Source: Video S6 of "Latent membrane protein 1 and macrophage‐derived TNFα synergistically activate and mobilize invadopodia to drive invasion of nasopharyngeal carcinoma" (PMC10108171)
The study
The authors use live-cell confocal imaging and molecular assays to study how Epstein-Barr virus (EBV) and signals from macrophages affect invadopodia in nasopharyngeal carcinoma cells. Invadopodia are actin-rich membrane protrusions that digest the surrounding matrix; in live imaging the authors recognise them as punctate dots of actin.

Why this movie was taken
It is part of the tests of LMP1, a membrane protein encoded by EBV. NPC43 EBV-negative cells, a human nasopharyngeal carcinoma subclone lacking the viral genome, were transiently transfected with EBFP2 alone (top row, Control) or EBFP2-LMP1 (bottom row, LMP1). Columns, left to right: LifeAct (red, labels filamentous actin), EBFP2 (blue, the free fluorescent protein in the top row and tagged LMP1 in the bottom row), and Merge. Text at the far right is a caption, not data. No clock or scale bar is printed; the frame interval and total duration are not given.

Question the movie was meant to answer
Does expressing LMP1 change actin organisation and invadopodia in these cells over time, and where is LMP1 relative to actin?

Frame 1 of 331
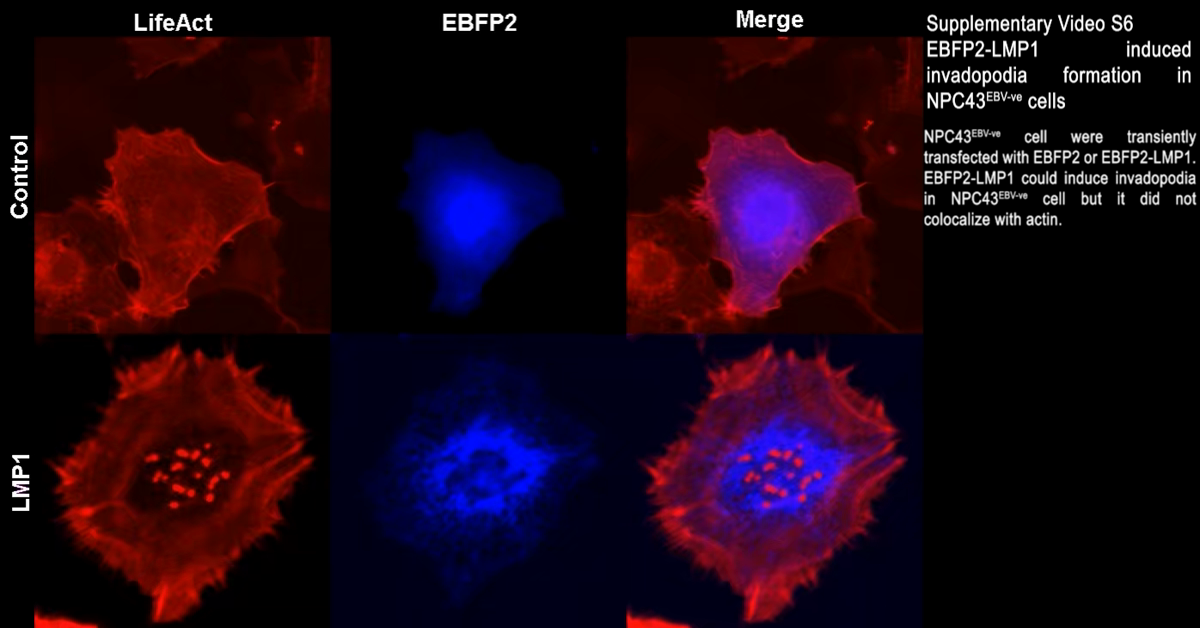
These nasopharyngeal carcinoma cells use filamentous actin, reported by LifeAct, both to spread and to build invadopodia. In other carcinoma cells, Src-family signalling and N-WASP–Arp2/3 assemble a branched actin core at the ventral membrane, where proteases such as MT1-MMP are delivered to digest matrix. LMP1 spans the membrane six times and signals without a ligand, engaging TRAFs and NF-κB; earlier work also links it to Cdc42, a plausible route to actin assembly. The movie asks whether LMP1 alone, without the rest of the virus, shifts actin into invadopodia.

The control cell holds its actin in a thin cortex, fine fibres and short edge spikes, with no cluster of central dots. Its free EBFP2 fills the cytoplasm and is strongest centrally, as expected for a soluble protein in the nucleus and thickest region.

The LMP1 cell already has well over a dozen compact actin puncta grouped beneath its centre, plus peripheral bundles and spikes, so the first assembly of these structures preceded filming. LMP1 sits in a reticular perinuclear pattern, probably Golgi and endosomal membranes, around and between the puncta rather than concentrated in them. This suggests it acts through signalling, not as a core component. Matrix digestion is not measured here.

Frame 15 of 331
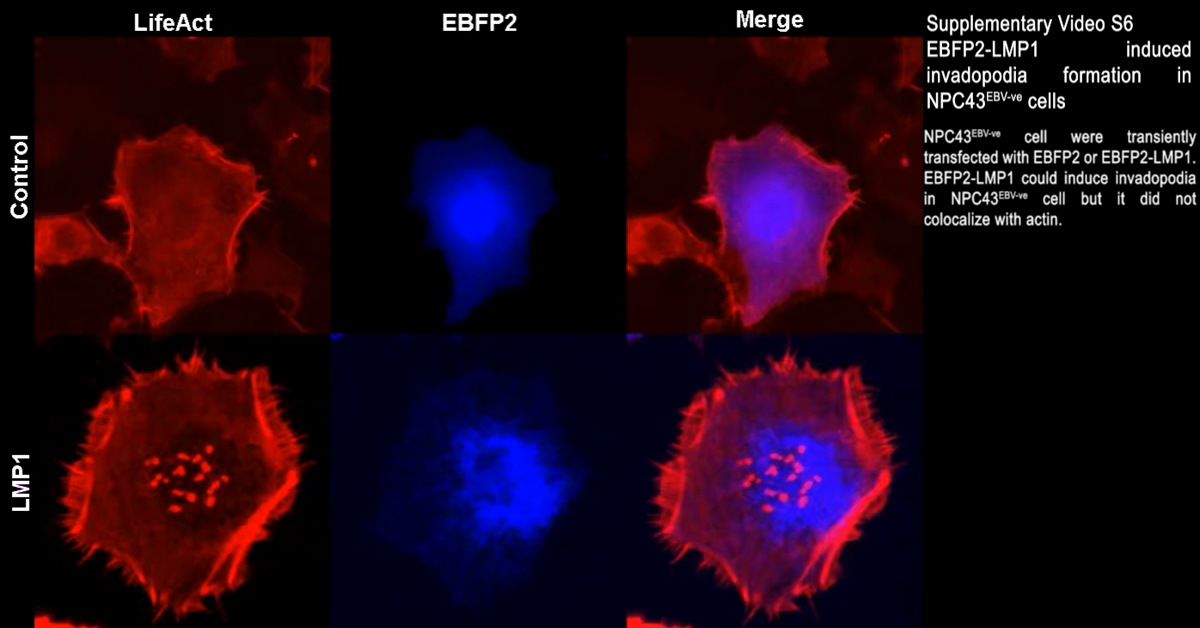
The LMP1 cell is running two actin systems at different speeds. Its central puncta keep nearly the same number and arrangement, so they behave as persistent structures probably anchored to the matrix. In other carcinoma cells, cortactin and Tks5 stabilise invadopodia in this way while actin keeps turning over inside them. The cell edge, by contrast, remodels continuously: spikes come and go, and thick actin bundles build up along several margins, most strongly on the side nearest the LMP1-rich compartment. Inward-bowed edges between anchored corners suggest myosin tension.

The LMP1 compartment itself shifts from a ring around the puncta to a mass on one side, yet the puncta do not follow. This strengthens the view that LMP1 is not a structural part of them, although a small focus change could exaggerate the shift.

The control cell also reshapes, drawing in one side and narrowing its tail as a neighbour withdraws, but forms no puncta. Edge motility alone therefore does not produce them here.

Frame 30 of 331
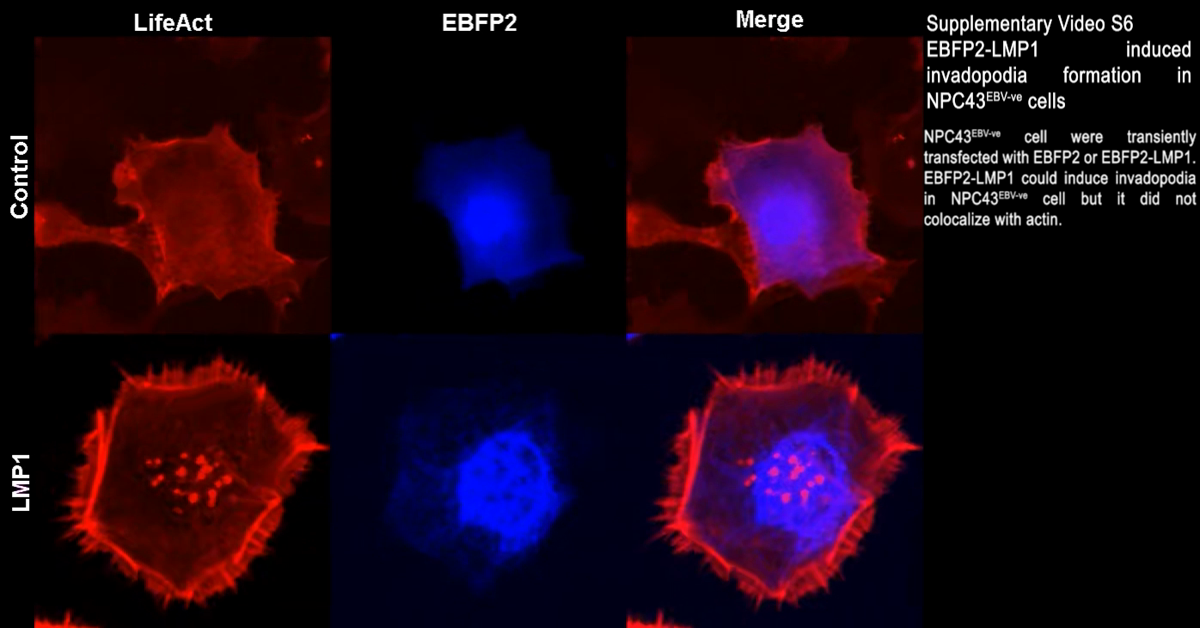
The LMP1 cell is moving its contractile actin around the margin while keeping its invadopodial cluster in place. The thick bundle beside the LMP1 compartment thins and breaks up, while a long, straight bundle strengthens along the opposite edge. Myosin II probably gathers filaments wherever the edge is held between adhesions, so the earlier match between bundle and LMP1 was transient and does not suggest local control by LMP1.

The puncta change size independently of one another: several shrink or fade, while one on the LMP1-rich side swells. That mixture fits actin turnover within individual cores better than defocus of the whole cluster. LMP1 condenses from an open network into a rounded mass that now covers most of the puncta, but its small dark gaps fall on them. The membranes therefore probably lie over or around the cores and are thinned where a core stands; overlap in projection is not accumulation.

The control cell retracts its tail and extends a new corner on the other side, again without assembling a punctate cluster.

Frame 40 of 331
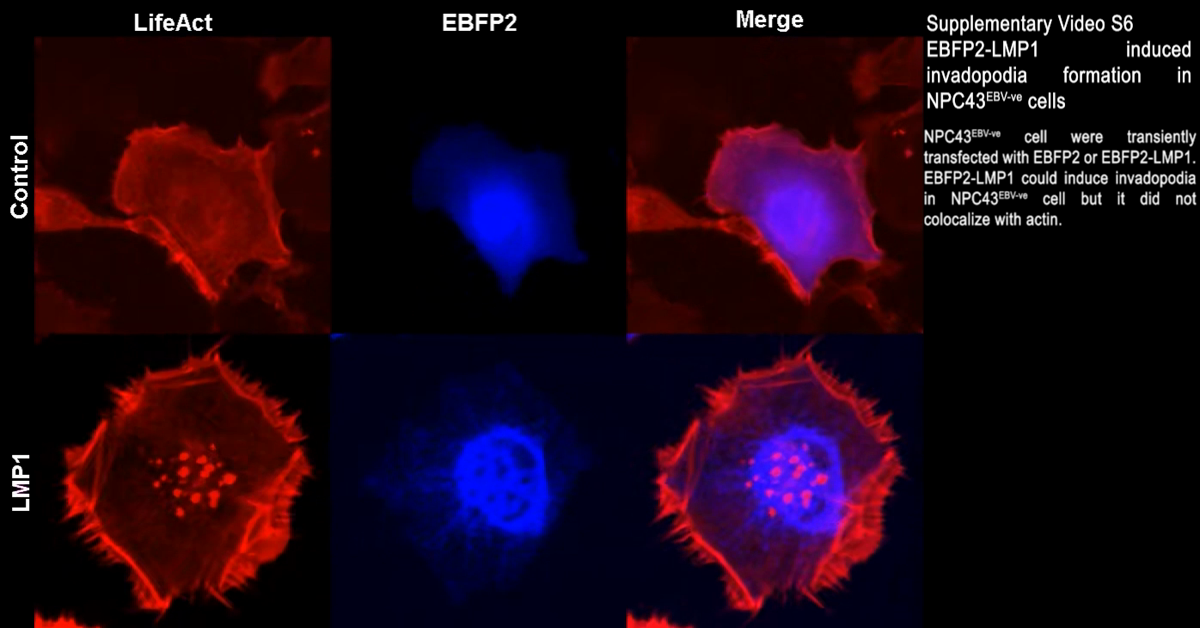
The LMP1 cell is renewing some invadopodial cores while its edge advances past older contractile bundles. Several puncta that had faded fill out again and others shrink, so the number and total area of cores barely change. Polymerisation and disassembly running separately in each core would explain this. New puncta also strengthen on the side toward which the LMP1 mass had moved. At the margin, the long bundle splays into thinner strands while spikes extend beyond it, and another bundle is left inside the new edge. Actin then builds up and broadens along the side facing the LMP1 mass, probably as a protruding, ruffling lamella.

LMP1 membranes open into a mesh with larger gaps and fine strands radiating outward, possibly carried along microtubules. Many of the smaller gaps again line up with puncta, so actin cores probably exclude these membranes or hold them away from the focal plane.

The control cell draws one side into a straight, actin-rich edge and a tapered tail, with a broad front opposite, still without clustered puncta.

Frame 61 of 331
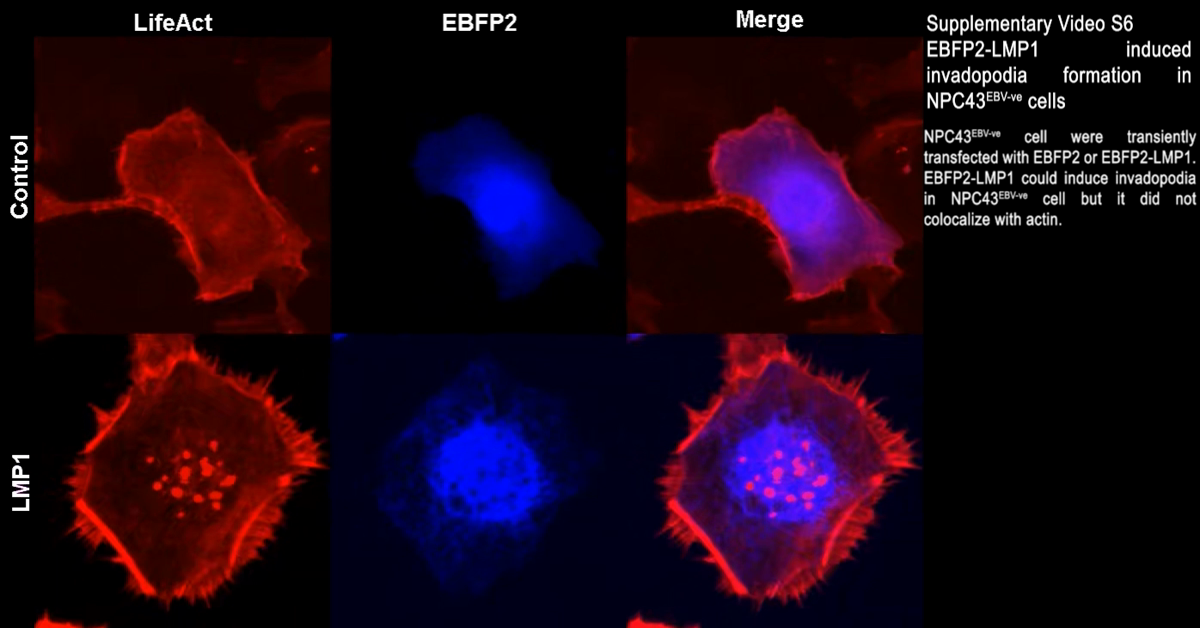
The LMP1 cell is redistributing its membranes and tightening its cortex, while its invadopodial cluster persists. The broad ruffling lamella collapses early into spikes, and the inner bundles fade or merge with the margin. Straight or inward-bowed actin bundles then span the corners, making the cell diamond-shaped, probably through myosin tension between adhesions. An actin-rich process meets the upper corner; whether it belongs to this cell or a neighbour is unclear.

Most puncta keep their places through this remodelling, supporting stable anchorage, while a few new ones appear, mainly on the side the LMP1 mass had entered. LMP1 membranes meanwhile contract from a wide-gapped ring into a compact, finely mottled mass over the cluster. The crescent-shaped gap beside the mass closes, so it was not made by cores, but the small LMP1-poor spots at the cores remain. Local exclusion by actin cores therefore still fits those spots.

The control cell broadens its former tail into a new protruding end, so that tail did not mark a fixed rear. It still assembles no punctate cluster.

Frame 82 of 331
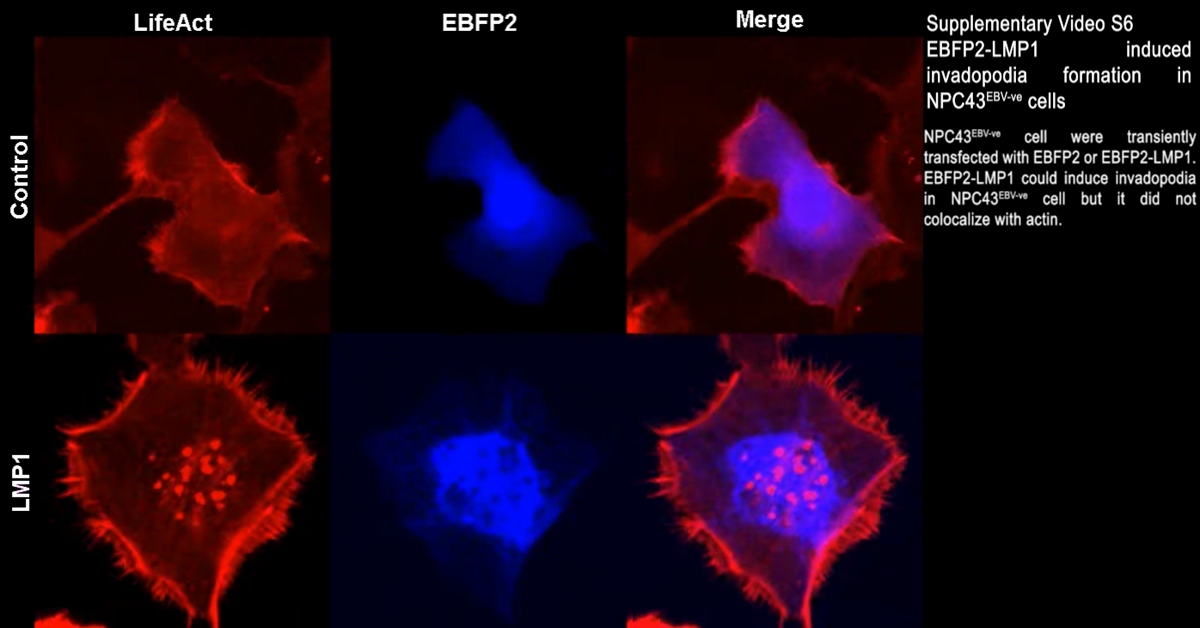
The LMP1 cell completes a cycle of protrusion and retraction at its edge while its invadopodial cores stay put. A spiky, actin-rich lamella first spreads beyond the bundle on one flank, then collapses around a newly held corner, leaving inward-bowed cortical arcs. Branched actin assembly probably drives the advance, and myosin tension between adhesions the withdrawal. The lower corner is meanwhile drawn into a narrow tail flanked by strong actin bundles.

Nearly all the puncta can be followed through this reshaping with very little displacement, so it neither scatters nor dissolves them. LMP1 membranes become a more angular mass with discrete gaps, many of which coincide with puncta, consistent with local exclusion by actin cores; unlabelled vesicles could account for gaps without a core. LMP1 is depleted rather than enriched at the cores.

The control cell spreads a spiky lobe beneath a deepening waist, where a neighbour's process thins, yet still forms no central punctate cluster.

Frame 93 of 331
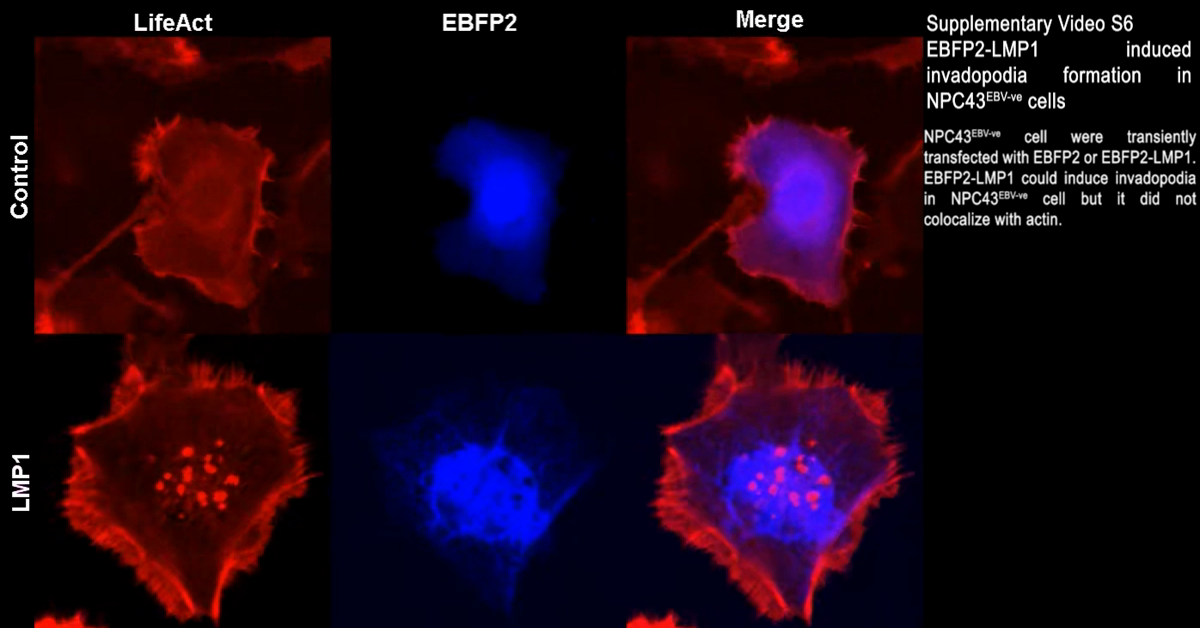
The LMP1 cell resumes protrusion around much of its margin while its invadopodial cores stay anchored. Spiky, actin-rich lamellae broaden on the side flank and across the upper shoulder, leaving the inward-bowed bundles behind the new edge. Branched actin assembly is probably again pushing membrane past contractile arcs still held between adhesions.

LMP1 membranes draw into a smaller, rounder mass and extend finer strands outward, including one toward the flank, possibly along microtubules. As the mass pulls away from the cluster's upper end, puncta there become exposed at or beyond its border without moving with it. The uppermost one loses about half its LifeAct signal but does not vanish. Those cores therefore need no continuous LMP1 overlap to exist, although overlap might still help to maintain them. Not every gap holds a core, so exclusion remains unproven.

The control cell shortens its upper lobe, withdraws its outer corner and fills the flank opposite its waist, becoming compact. Fine spikes line that edge, but no central punctate cluster forms.

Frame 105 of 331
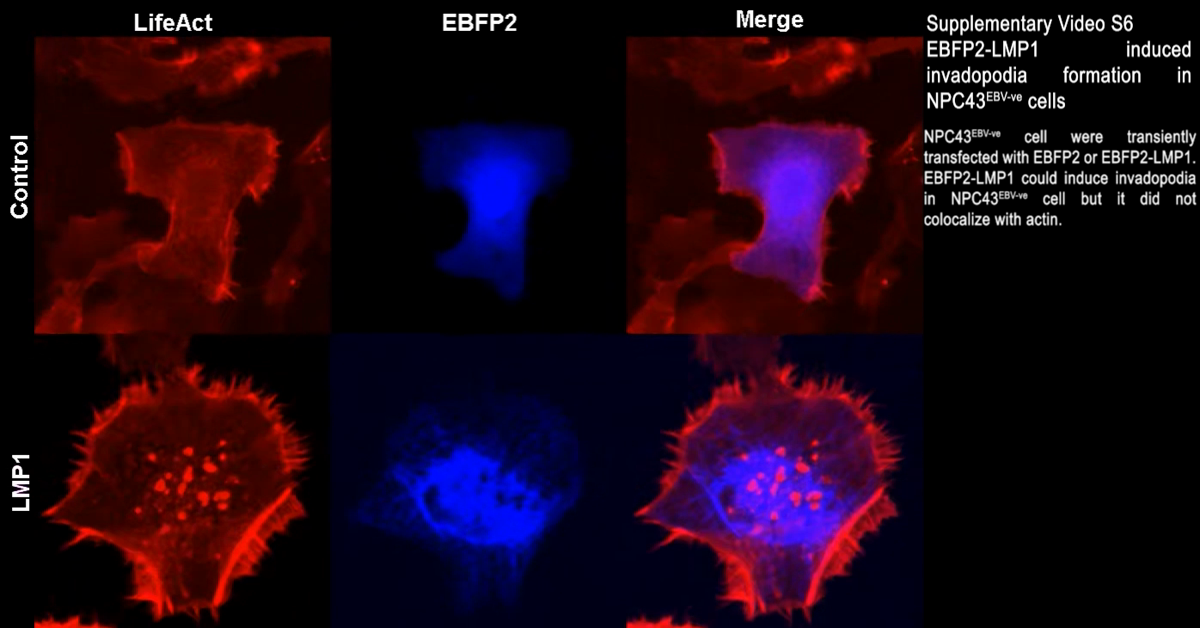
The LMP1 cell is extending its invadopodial cluster toward one side while its margin spreads. The main cores keep their arrangement, but small puncta become visible below and beside them, probably new or immature cores. One of these lies well outside the old cluster. Shortly before, a thin actin fibre had run from the side margin toward the cluster through the same place, so the core may have assembled along it. Early in the interval, the side lamella draws into a pointed corner that then persists, while the upper margin rounds out into a spiky front. The opposite lower flank keeps a thick, probably myosin-tensioned bundle.

LMP1 membranes loosen into an uneven mesh and shift toward the same side as the new puncta, with a bright strand along one side and finer strands reaching into the lower tail. Several gaps coincide with large puncta, favouring local exclusion there, but the broad side gap holds no core, so exclusion cannot explain every gap. The uppermost puncta persist outside the dense LMP1 region.

The control cell deepens its waist, broadens its upper end and narrows its lower lobe, becoming hourglass-shaped. This strong reshaping still produces no central punctate cluster.

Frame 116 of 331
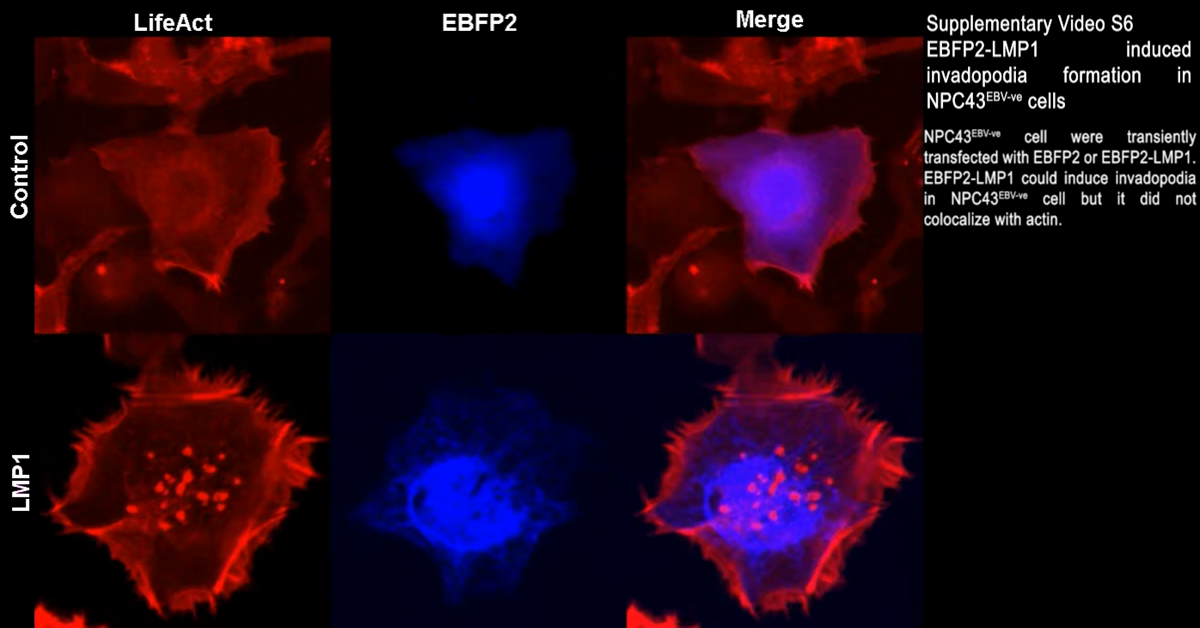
The LMP1 cell converts a burst of edge protrusion into tensioned cortex while its invadopodial cluster gains lasting members on one side. Actin first thickens across the upper front into a dense, spiky lamella, then thins into straight bundles along the margin facing a neighbour's process, probably as myosin II aligns filaments between adhesions. A ruffling lamella then builds on the adjacent flank as the long lower bundle weakens and fragments.

The main puncta keep their places. The faintest specks below them come and go, but the outlying core on the lower side brightens and grows, and others join it between there and the older cluster. Focus alone would not brighten these while cores on the opposite side weaken, so this is probably local actin assembly. LMP1 membranes round up behind a curved strand and shift toward the same side, with finer strands converging in the tail. The uppermost puncta remain outside the dense mass, so LMP1 overlap does not simply decide where cores survive.

The control cell withdraws its lower side corner, fills its waist and becomes roughly triangular, with an actin-rich concave lower edge. It still forms no punctate cluster; the bright dot nearby lies outside its EBFP2-filled body.

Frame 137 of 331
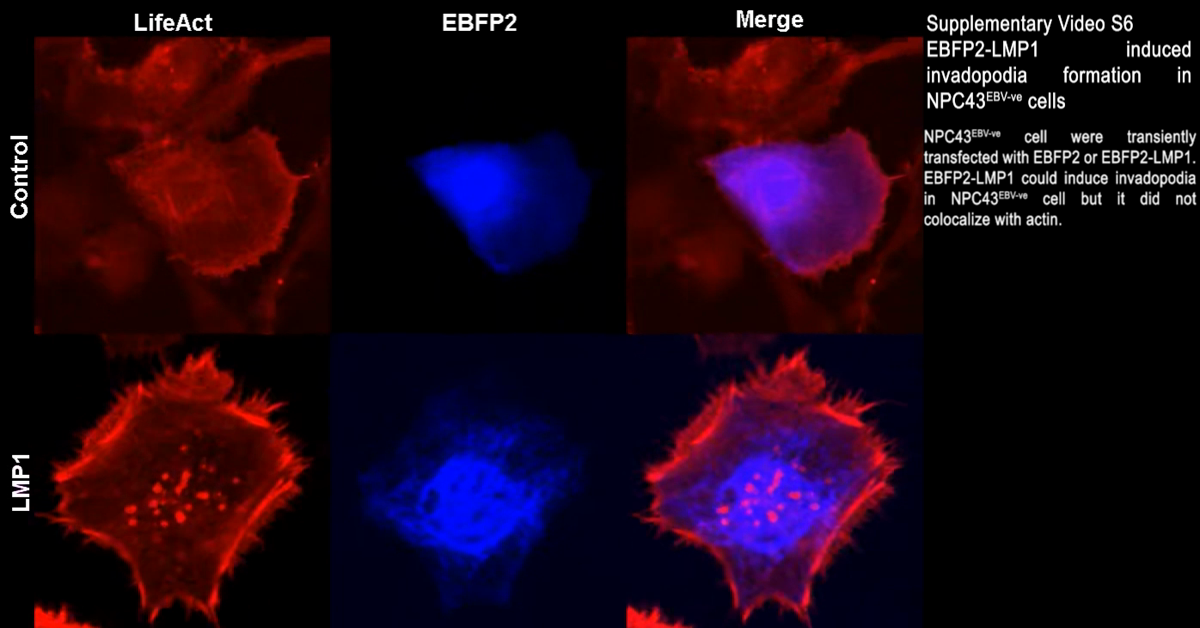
The LMP1 cell runs another protrusion–contraction cycle, and its invadopodial cluster moves its centre by losing cores on one side and keeping those it has gained on the other. As the neighbour's process withdraws, a spiky lamella spreads over the upper margins, leaving the straight bundle behind its edge. Late on, protrusion concentrates in one ruffling upper lobe, while the adjacent flank tightens into straight bundles and the lower end draws into a forked tail between inward-bowed arcs, probably through myosin tension.

The central cores hold their positions, but several puncta at the cluster's upper and outer side shrink or fade, while cores on the lower side persist and small ones join them along a passing actin streak. The fading cores lay mostly outside dense LMP1, so my statement that overlap does not decide core survival now looks too firm, although local turnover or some defocus could explain part of the loss. LMP1 membranes spread into coarse strands, then regather into a gapped mass, still without concentrating in the cores.

The control cell withdraws its lower tip and becomes fan-shaped, with a broad, spiky front and its brightest EBFP2 region toward the straight rear. Fine internal actin fibres appear, but no punctate cluster, so polarised spreading does not produce one here.

